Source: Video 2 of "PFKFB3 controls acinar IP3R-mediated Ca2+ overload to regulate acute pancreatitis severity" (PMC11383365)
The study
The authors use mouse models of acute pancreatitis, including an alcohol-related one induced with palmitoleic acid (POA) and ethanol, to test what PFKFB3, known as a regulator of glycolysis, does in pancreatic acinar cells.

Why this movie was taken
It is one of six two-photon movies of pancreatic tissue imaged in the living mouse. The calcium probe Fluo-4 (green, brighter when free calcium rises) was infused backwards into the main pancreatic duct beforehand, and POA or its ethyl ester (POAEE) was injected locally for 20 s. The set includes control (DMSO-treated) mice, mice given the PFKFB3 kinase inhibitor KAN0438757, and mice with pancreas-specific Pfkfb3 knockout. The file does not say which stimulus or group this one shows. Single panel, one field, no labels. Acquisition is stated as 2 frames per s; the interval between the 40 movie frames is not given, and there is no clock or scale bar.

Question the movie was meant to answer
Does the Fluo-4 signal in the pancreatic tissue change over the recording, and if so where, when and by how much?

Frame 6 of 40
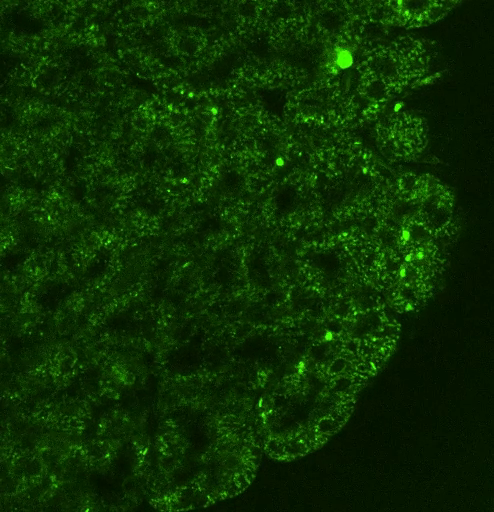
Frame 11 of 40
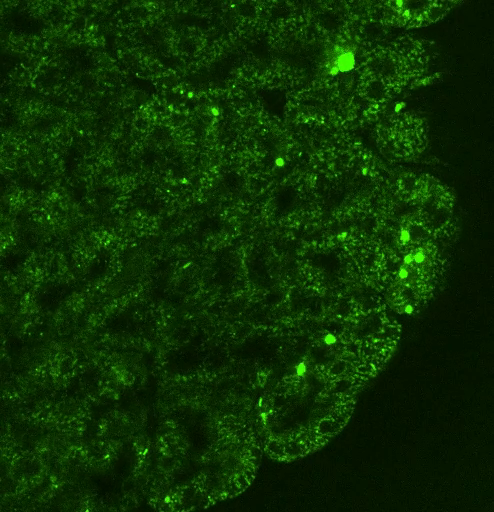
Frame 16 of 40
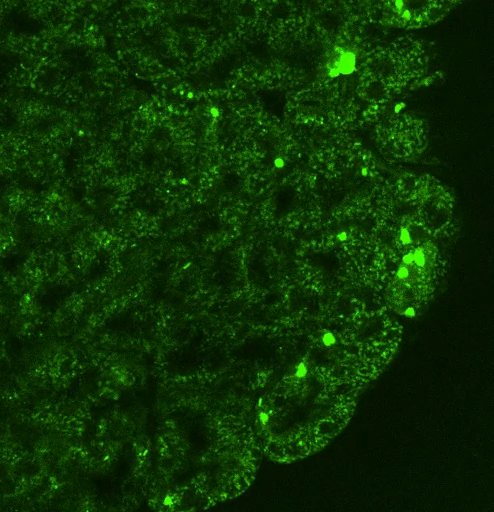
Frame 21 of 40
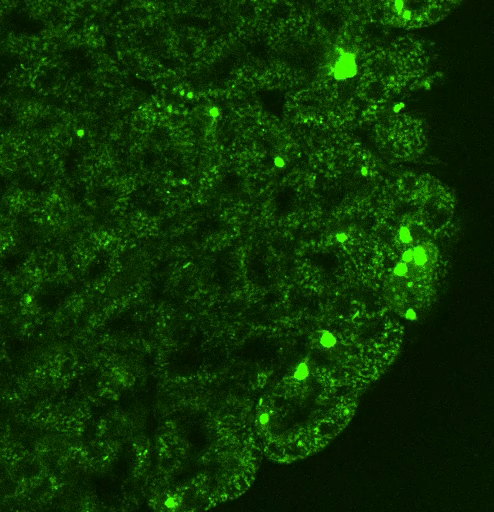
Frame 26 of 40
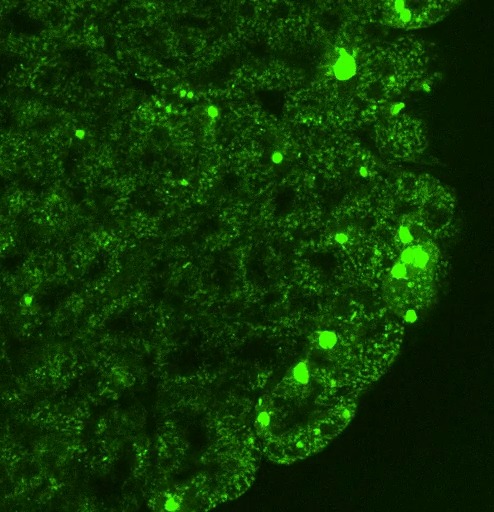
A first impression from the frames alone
Many growing bodies lie along acinar borders, which raises a basal or interstitial origin. Seen: the two main bodies of the large lower acinus and the body at its far end line up along the acinus's inner contour rather than its centre. A faint strand seems to run along that contour between the two main bodies from about frame 14. Other foci sit on the outer rim, in the gap below the edge acinus, and beside a cleft near the upper edge. Established: the apical pole and lumen are normally central, while capillaries, stellate cells and macrophages lie against the basal side. Inference: some bodies may be basal acinar blebs, misdirected basal vacuoles, or calcium-loaded interstitial cells. If so, the brightest Fluo-4 gain would not be acinar cytosolic calcium, although acinar cells are the intended target. The contour is faint, and the strand could instead be a lumen or small duct linking the bodies, so this is a lead rather than a demonstrated location.

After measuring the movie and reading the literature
Glowing bodies at acinar borders: location remains unresolved
In a living mouse pancreas, bright calcium-dye bodies swell to many times their starting size; three of seven in the best-resolved lobule lie against its outer border, but others start beside what look like nuclei, and one unlabelled plane cannot show whether they belong to the cell base, the cell interior or another cell type.

What the finding needs, a z-stack with membrane and cell-type labels, does not exist, and the one pixel test of border preference failed its own control: nuclei, which should be basal, were not peripheral by that measure. The location therefore stays open.

The growth is real. Bright bodies rise from 4 to 34 and their area from 213 to 8517 px, while the frame median moves only from 43 to 49. In the lower lobule 3 of 7 bodies begin 6-8 px inside the left border, beside a dark band that looks like a septum. One more bulges at the rim of the edge acinus, though drift may explain about half of its movement. Against a general rule, the seven bodies show no border preference (p=0.76) and 4 of 7 lie within about 10 px of nuclei marked by eye. The strand said to appear at frame 14 is there from the first frames and looks like the tissue edge.

I lean, at about even odds, towards most bodies lying inside injured superficial acinar cells. Surrounding signal filled nuclear regions at two measured sites (36 to 149 and 34 to 121), video 1 looks alike, and a video 4 body grows against a nucleus. But isolated interior bodies show no evident filling, bloom could mimic it, and I did not score all 32 bodies. Stellate cells remain possible for some: they stain more strongly with Fluo-4 and respond to ethanol with POA. Basal vacuole fusion and blebbing are known in isolated acinar cells, so little is new.

A side result matters for the experiment. Fig. 5E identifies this as the KAN0438757 plus POA field, with an arrow at 20 s. If movies and plots share a time axis, bright area grows before the arrow in 4 of 4 movies with bodies, although video 1 is nearly flat for frames 2-8 and speeds up afterwards. In this movie 17 of 32 bodies start within 60 px of the tissue edge. Laser damage, known to make growing fluorescent spots, may contribute; drug access and imaging depth predict the same edge bias, and the paper's 20 s dye-only trace is flat. No laser-only movie was available. Bodies occur in 3 of 5 other movies and not in knockout videos 3 and 6, whose tissue or zoom looks different.

The paper prints this field and plots mean ROI intensity as acinar calcium; I found no discussion of where the bodies lie.

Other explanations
(1) Laser-induced damage or photoproducts as a contributor, about 40% (overlaps with the best explanation). FOR: pre-arrow growth in 4 of 4 movies; 17 of 32 bodies start within 60 px of the tissue edge, 3.7 per 10,000 px against 0.56 at 120-240 px, with similar starting brightness (this movie only); PMC4208781 reports fluorescent spots growing in number and size under repeated multiphoton scanning. AGAINST: that paper saw no nuclear rise, whereas nuclear regions brighten here (bloom may explain it), and its brain examples needed about 30-110 scans; edge bias also fits local POA access or shallow depth; video 1 speeds up after the arrow; videos 3 and 6 have none. Test needed, not possible here: an unstimulated laser-only recording; laser power was not found in the passages read.
(2) Stellate cells, macrophages or other interstitial cells: about 15% for most bodies, about 30% for at least a few. FOR: 3 of 7 at a border, cleft foci; stellate cells show stronger Fluo-4 staining than acinar cells (PMC5088250) and respond to ethanol with POA/POAEE (PMC9421659). AGAINST: the followed bodies begin as 5-40 px foci (one, E, already 178 px) and grow as rounded blobs. No marker.
(3) Endocytic vacuoles or basal blebs, about 20% for a subset. FOR: both known in acinar cells (PMC6023832); one rim body bulges outward. AGAINST: partly drift; no tracer, retraction or fusion seen.
(4) Lumen or small duct linking bodies, about 10%: no continuous strand; ridge predates the bodies' growth.
(5) Dye or lipid droplets, about 5-10%: round and bright, but many are growing before the arrow.

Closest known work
Nearest, opened: PMC6023832. Same: large bodies in acinar cells, basal position and basal fusion, followed by blebbing. Differs: isolated cells, CCK or TLC-S, tracer-filled vacuoles, hours of observation. Left as new: only an in vivo, Fluo-4-bright example of bodies near a border, of unproven identity. Also opened: PMC5088250 (stellate cells stain brighter with Fluo-4 in lobules; bile acids); PMC9421659 (ethanol with POA/POAEE raises calcium in cultured stellate cells); PMC6046068 (acinar, stellate and nerve signals in lobules); PMC4208781 (growing multiphoton-damage spots, label-free, mainly brain). Abstract only: PMC8788766 (pancreatic immune cells in situ), PMC6203801 (intravital calcium in secretory glands).

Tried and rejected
Border-depth test, seven bodies: null, positive control failed, inconclusive. Avoidance of dark centre: too few bodies. Strand at frame 14: rejected, ridge present from the start. Duplicate frames: none in videos 1, 2, 4, 5. Automated nuclear-size comparison of zoom: no clear scale peak; by eye video 6 has lower zoom and video 3 different-looking tissue. Literature searches for in vivo Fluo-4 pancreas and acinar blebs: no direct match. Not done: scoring all 32 bodies for cell filling, and edge density in videos 1, 4 and 5; I kept the last call of the limit for this report.

